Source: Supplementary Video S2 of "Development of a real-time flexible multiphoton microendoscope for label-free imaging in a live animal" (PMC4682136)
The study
The authors build a thin (2.2 mm) two-photon microendoscope fed by a 5 m optical fibre and test it on unstained fixed or fresh tissues and on the kidney of living, anaesthetised mice.

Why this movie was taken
It is part of the in vivo test. The kidney of an anaesthetised mouse was lifted from the body and clamped between two tongue depressors under the probe. No dye or genetic label is used. Green is second harmonic generation from collagen of the kidney capsule (its thin outer layer); red is two-photon autofluorescence from intracellular flavins in epithelial cells of the kidney tubules. Excitation is at 810 nm. Single panel, round spiral-scanned field 250 µm wide, recorded at 8 frames per second; clock at top left, 00:00 to 00:14 (read as seconds). Scale bar 50 µm. Thin periodic striations at the borders of the field are a scanning artefact. The caption does not say whether this kidney is healthy or fibrotic, or give the imaging depth.

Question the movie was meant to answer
What can be seen of the capsule and tubules in a living kidney without labels, and how does the image behave over time in a breathing animal?

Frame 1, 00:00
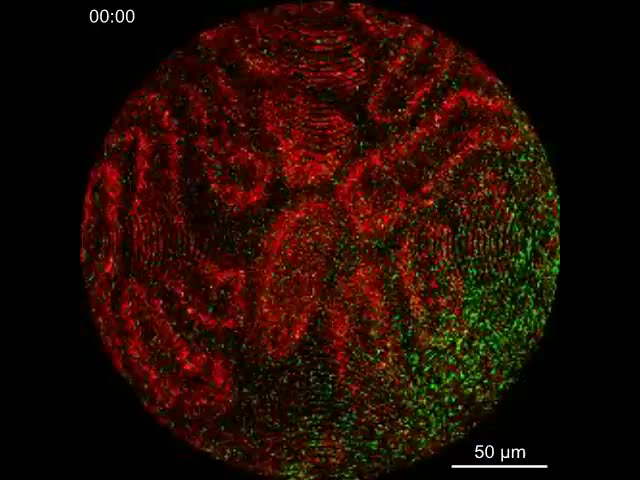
The outer cortex of a living mouse kidney lies under the probe: a thin collagen capsule covering tightly folded tubules, with blood capillaries running between them. Tubule cells reclaim most of the filtered salt, water and nutrients, and the mitochondria that power this transport contain much of the cells' flavin, so the epithelium is visible without dye. Fibrillar collagen produces second harmonic because its molecules are packed in ordered, polar arrays. The test is whether both tissues stay recognisable while breathing and pulse push on a clamped organ.

At this moment the tubules are well resolved. Flavin-bearing walls form loops, paired bands and a ring about 30 µm across around a dark centre, as expected when one convoluted tube is cut at different angles. The dark centre is probably open lumen; the gaps between tubules probably hold capillaries and interstitium, which contain little flavin. Many profiles are probably proximal tubule, which dominates the superficial cortex, though no marker confirms it.

Capsular collagen is concentrated along one flank, grading into tubules, so the optical plane probably cuts the curved or tilted surface obliquely. That layout does not indicate fibrosis, and one frame cannot yet reveal motion or blood flow.

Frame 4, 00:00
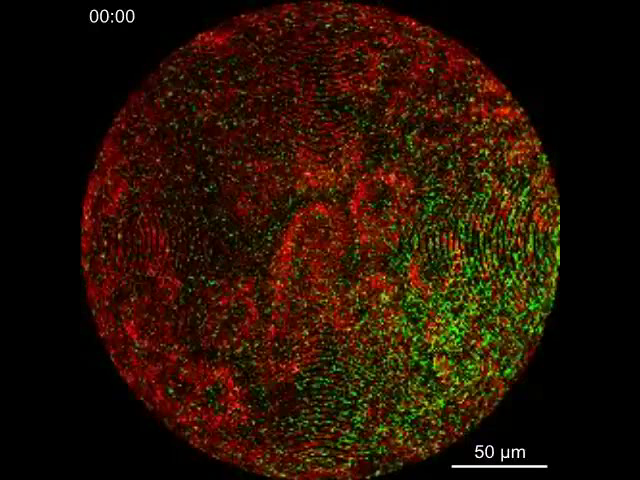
The kidney has just moved abruptly relative to the probe, within one scan of about 0.12 s, probably pushed by a breath or a pulse. Tubule walls far from the capsule fade, while tubule profiles brighten inside the collagen-rich flank, where a small ring of epithelium now stands out. The long paired-wall tubule is cut as a closed ring about 30 µm across, and the arched tubule keeps its place but narrows to a bright-rimmed profile.

Tubules lie beneath the capsule, so epithelium appearing within the flank suggests that the focal plane there now cuts deeper into the cortex, not closer to the surface. Tubules on the opposite side may have dropped too deep or tilted out of good focus. Capsular collagen remains over the flank and reaches somewhat farther inward, so a purely axial shift does not explain everything: sideways sliding, tilt or movement during the spiral scan probably contributes.

A metabolic change in flavin would not recut tubules into new outlines, and new collagen cannot form this fast. A single jolt cannot separate breathing from pulse or clamp slip; a repeated return to the earlier view would favour a body rhythm.

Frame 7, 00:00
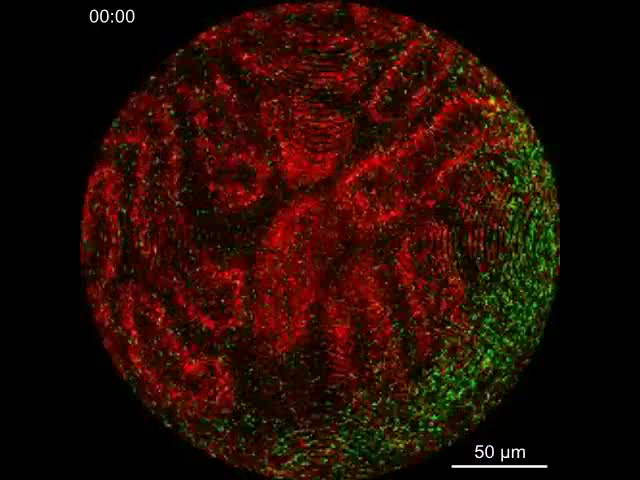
The kidney has sprung back: flavin-bearing walls reappear together across the cortex, and capsular collagen is confined mainly to the flank. The roughly 30 µm ring returns, and the closed profile near the centre opens again into the long tubule whose paired walls run toward the capsule, closely matching the opening layout. The central arched tubule now appears broader and more filled, as expected if the plane cuts its epithelium at a different level.

This out-and-back movement, complete within about a quarter of a second, points to elastic displacement of intact tissue and weakens the case for lasting clamp slip. It fits a breath pushing the kidney and letting it recoil, but a single cycle shows no rhythm, and pulse remains possible, especially at 8 scans per second.

Each scan is shown unchanged for three or four frames, so the apparent stillness between jumps is not a pause in the tissue.

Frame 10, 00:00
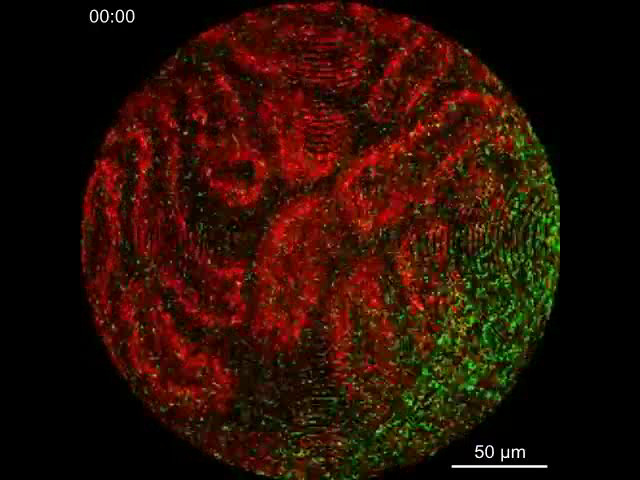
The kidney has settled close to its recoiled position, with only a small residual shift that trims each structure at a slightly different level. Tubule walls stay sharp across most of the cortex, and the ring, the arch and the long paired-wall tubule keep their places to within a few micrometres, so this is far smaller than the earlier jolt.

Capsular collagen reaches farther inward along part of the flank, mixing with tubule epithelium, but thins along the adjoining edge. That uneven exchange fits a slight tilt or sideways slide better than a uniform change in depth.

The ring now shows a clearer dark centre, and the arched tubule a brighter rim around a dimmer interior. The plane probably passes nearer their lumens; real widening of a lumen cannot be excluded, but the simultaneous collagen shift favours motion. Residual recoil or pulse could cause this, and no breathing rhythm is established yet.

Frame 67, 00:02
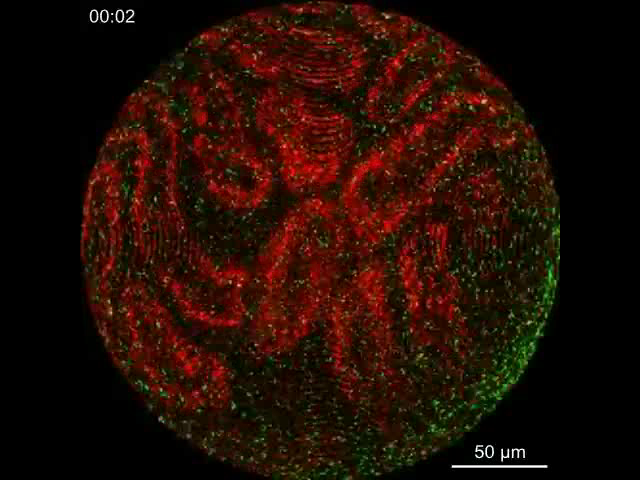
The kidney is being carried back and forth past the probe in a steady rhythm. Excursions like the first jolt recur about every 0.35 s, each caught by one scan or two, and two seconds on the same tubules still return to nearly the same places: the ring, the arch and the long paired-wall tubule stay within about 3 µm. That recurrence favours elastic motion of intact cortex over clamp slip.

The rhythm is near 2.9 per second, or about 170 per minute. In other anaesthetised mice, breathing averaged 150 to 183 per minute and heart rate 236 to 284, depending on the drugs (PMC8222234), so breathing fits directly. A heartbeat near 305 per minute would look the same at 8 scans per second, so pulse remains possible.

In the latest scans capsular collagen shrinks to a thin rim, and the arched tubule changes from a filled profile to separated walls around a dimmer interior. The plane probably cuts deeper here, nearer the lumen, though tilt may contribute. Tubule flavin signal also weakens, having been strong a fraction of a second earlier. This swing probably reflects focus, light collection or scan blur, not metabolism; bleaching would not recover so readily.

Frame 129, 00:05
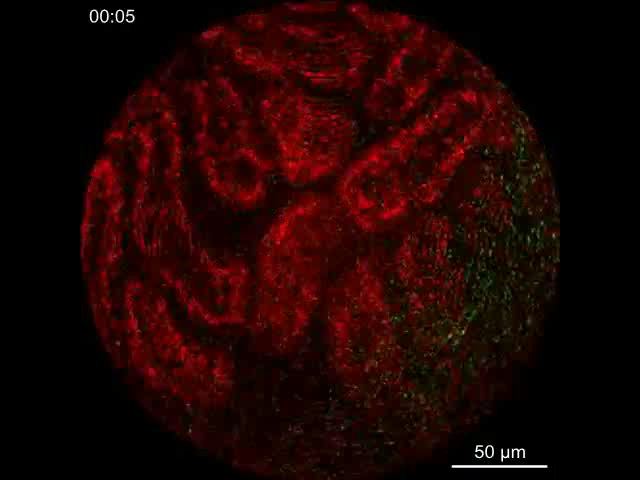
The kidney keeps sliding past the probe elastically about every 0.35 s, and its cortex has not visibly changed in three seconds. At several extremes in this stretch, tubules far from the capsule fade, epithelial rings appear where collagen covered the flank, and the long paired-wall tubule becomes a closed ring. Epithelium appearing beneath the capsule suggests that the plane then cuts deeper there. Each time, the ring, the arch and the long tubule return to nearly the same places, with no lasting drift, swelling or flavin loss.

Within the last 0.3 s, the arched tubule goes from filled to open, with separated walls, and back to filled. Capsular collagen retreats to the rim when the tubule opens and lies farther inward when it fills. This makes real lumen widening unlikely: the plane probably alternates between grazing epithelium and cutting nearer the lumen.

Collagen now lies inward of a dimmer outer edge, as expected if part of the plane crosses the thin capsule and emerges outside it. Its faintness is not collagen loss, since the collagen-channel grain dims across the whole field and the flank still stands well above it. Breathing remains a likely driver, but only two or three scans sample each cycle, so an undersampled heartbeat would look alike.

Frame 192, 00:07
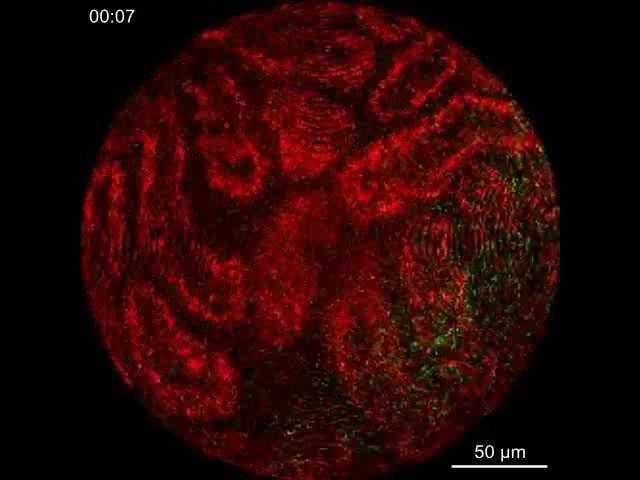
The kidney is still riding elastically past the probe at seven seconds, with further large excursions about every 0.35 s or a multiple of it, and its cortex shows no lasting drift, swelling or flavin loss. The ring, arch and long paired-wall tubule all persist close to their places.

In under half a second, capsular collagen spreads over the flank, then recedes to uncover a paired-wall tubule that probably lies just beneath it, then shrinks to a thin rim. The ring also changes, from a closed circle to a hook continuous with two parallel walls. It is therefore probably a bend of one convoluted tubule, cut at different levels.

Collagen and tubule outlines do not move in lockstep: the arch fills while collagen is confined to the rim, and opens while some collagen remains inward. Over the cycles so far, collagen tends to clear during or just after a tubule excursion. The tissue therefore probably follows a slightly different path out and back, with tilt or sideways sliding accompanying the depth change. Several tubules change together between successive scans, which still argues against lumen widening. Breathing remains a plausible driver, though neither it nor the pulse was recorded.

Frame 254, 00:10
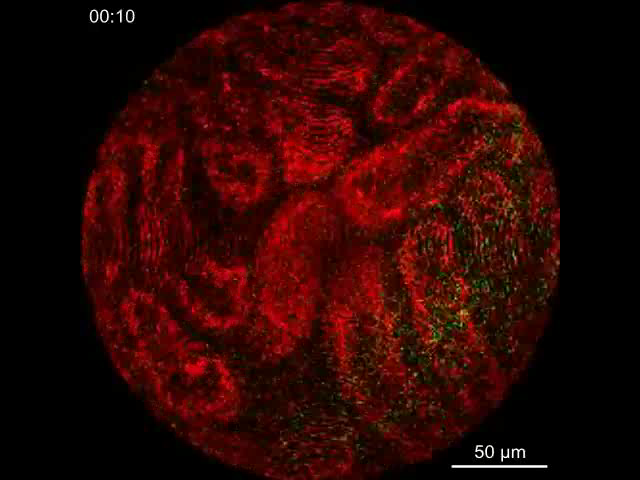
The clamped kidney is still moving elastically at ten seconds, and its cortex looks structurally unchanged: the ring, the arch and the long paired-wall tubule lie within several micrometres of their places at seven seconds. Large excursions near 8.0, 8.4 and 9.5 s were each followed by recovery of the layout.

Four successive scans, spanning about 0.4 s, each cut a different level. Capsular collagen covers the flank, retreats to the rim as the arch opens into separated walls, partly returns as the arch fills, then thins to specks over a tubule loop that probably lies just beneath the capsule. The long tubule now shows a rounded end; a nephron tubule would not stop there, so it probably bends out of the plane.

The last view does not match the first, as expected if the tissue repeats every 0.35 s: three scans take 0.375 s, so each group of three samples a slightly later part of the cycle. The strength of the recorded excursions therefore need not reflect the strength of each push.

Oxygen loss from clamping would be expected to reduce flavins and dim the epithelium persistently. Tubule signal instead recovers between scans, so no such decline is evident, though motion could hide a small one.

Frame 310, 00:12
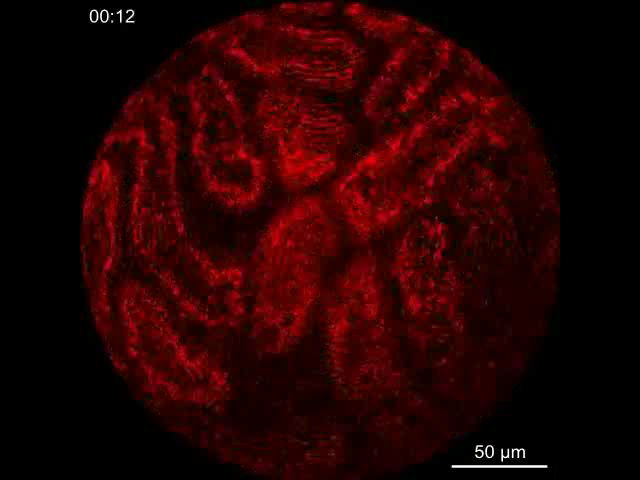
The clamped cortex is still moving elastically at twelve seconds, with no lasting structural change: the ring, the arch and the long paired-wall tubule remain within several micrometres of their earlier places.

Between successive scans, about 0.12 s apart, the long tubule shortens from two parallel walls to a closed, rounded profile, then opens out again. The ring likewise switches between a hook joined to parallel walls and a small closed circle. Both changes support convoluted tubules bending through the moving plane. The flank tubule reappears in the scan where collagen clears, fitting its place just beneath the capsule and a plane that cuts deeper there.

In the latest scan the flank is still dark, although the tubule layout has already returned to the one seen earlier with abundant collagen. The capsule is probably still there. In earlier cycles too, collagen often returned later than the tubules, as expected if the organ recoils by a slightly different path or tilt. The collagen-channel grain is also very faint in this scan, but collagen stood out clearly over similarly faint grain at five seconds, so display scaling alone does not explain its absence. Tubule outlines are the safer guide to depth. Breathing remains plausible, but unproven against pulse.

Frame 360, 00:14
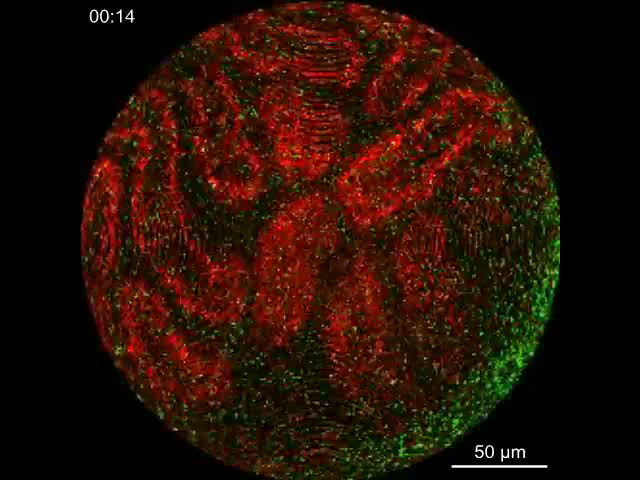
The clamped kidney makes another large excursion and recoils by the next scan, about 0.12 s later, ending at fourteen seconds with its tubule layout largely restored. At the extreme, epithelium far from the capsule fades, including the familiar ring, while the long paired-wall tubule becomes a closed ring about 30 µm across around a dark centre, probably its lumen. In the next scan its parallel walls return, strengthening the case that a bending tubule is being cut at different levels.

Collagen already covers the flank one scan before the tubules fade and spreads little farther, then shrinks to the outer rim just after they return. Collagen and tubules thus follow the same motion at different moments, so tilt or sideways movement probably accompanies the change in depth.

The excursion shows nearly the same set of tubule outlines as those of the first seconds, and it belongs to a rhythm still near 2.9 per second. So regular a push fits fast breathing, or a heartbeat near 305 per minute recorded too sparsely. Capsule and tubules stay recognisable without labels, with no evident lasting damage or flavin loss.

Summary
The superficial kidney cortex packs convoluted tubules beneath a thin collagen capsule. Tubule epithelium reclaims filtered salt, water and nutrients, and its mitochondria hold much of the flavin that makes it visible; ordered capsular collagen is visible by second harmonic. At 00:00 the cortex jolts: tubules far from the capsule fade, epithelial profiles appear beneath the capsule, and the layout recoils within about a quarter of a second. Similar excursions then recur about every 0.35 s to 00:14. At their extremes tubule rings show where the flank was mostly capsule, so the plane probably cuts deeper there. Between excursions the ring, the arch and the long paired-wall tubule return to within about 2 to 3 µm, with only about 1 µm of drift over the movie. Outlines that open, close or join within one or two scans mostly reflect bent tubules cut at changing levels and tilts, not tubules changing shape. No lasting swelling, collagen change or flavin loss is evident.

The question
The movie answers the first part clearly and the second partly. Capsule and tubule epithelium are distinguishable without labels from 00:00 to 00:14, and tubule walls and probable lumens are clearest between excursions. Collagen is a poor guide to depth, since it often clears from the flank during or just after an excursion and its brightness swings with the display. Over time the tissue moves elastically and regularly, at about 2.9 cycles per second. Other anaesthetised mice breathed 150 to 183 times and had 236 to 284 heartbeats per minute on average (PMC8222234), so breathing near 175 per minute fits directly. A heartbeat near 305 per minute would look the same at 8 scans per second. With neither recorded, breathing is favoured but unproven. Scans that seem irregularly spaced arise because only two or three sample each cycle. Nor can this movie distinguish healthy from fibrotic kidney.

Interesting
First, several tubules keep a dark centre, notably the ring at 00:00, 00:05 and 00:10. Proximal tubules are generally held open by filtered fluid and tend to collapse when filtration stops, so open lumens could mean filtration continues despite clamping. I am moderately sure they are lumens, but unsure about flow. An injected filterable dye, followed by brief arterial occlusion, would test this.

Second, tubule flavin signal recovers after each excursion through 00:14, and its level between excursions shows no clear trend. This argues against large, progressive oxygen loss, which should reduce flavins and dim them. However, scan-to-scan brightness varies by about 14 percent, which could hide a modest decline, and clamping preceded recording, so an earlier loss cannot be excluded. Motion-gated flavin and NADH imaging during ischaemia and reperfusion would calibrate it.

Third, a tubule far from the capsule contains a brighter patch that returns in the same place through much of the movie. In several views it joins a hooked wall, so it is probably epithelium grazed where the tubule bends; dense mitochondria or lysosomes with lipofuscin remain possible. Confidence is moderate for the bend, low for the organelles. Spectral or lifetime imaging in a gated depth stack, with a lysosomal dye, would separate these.

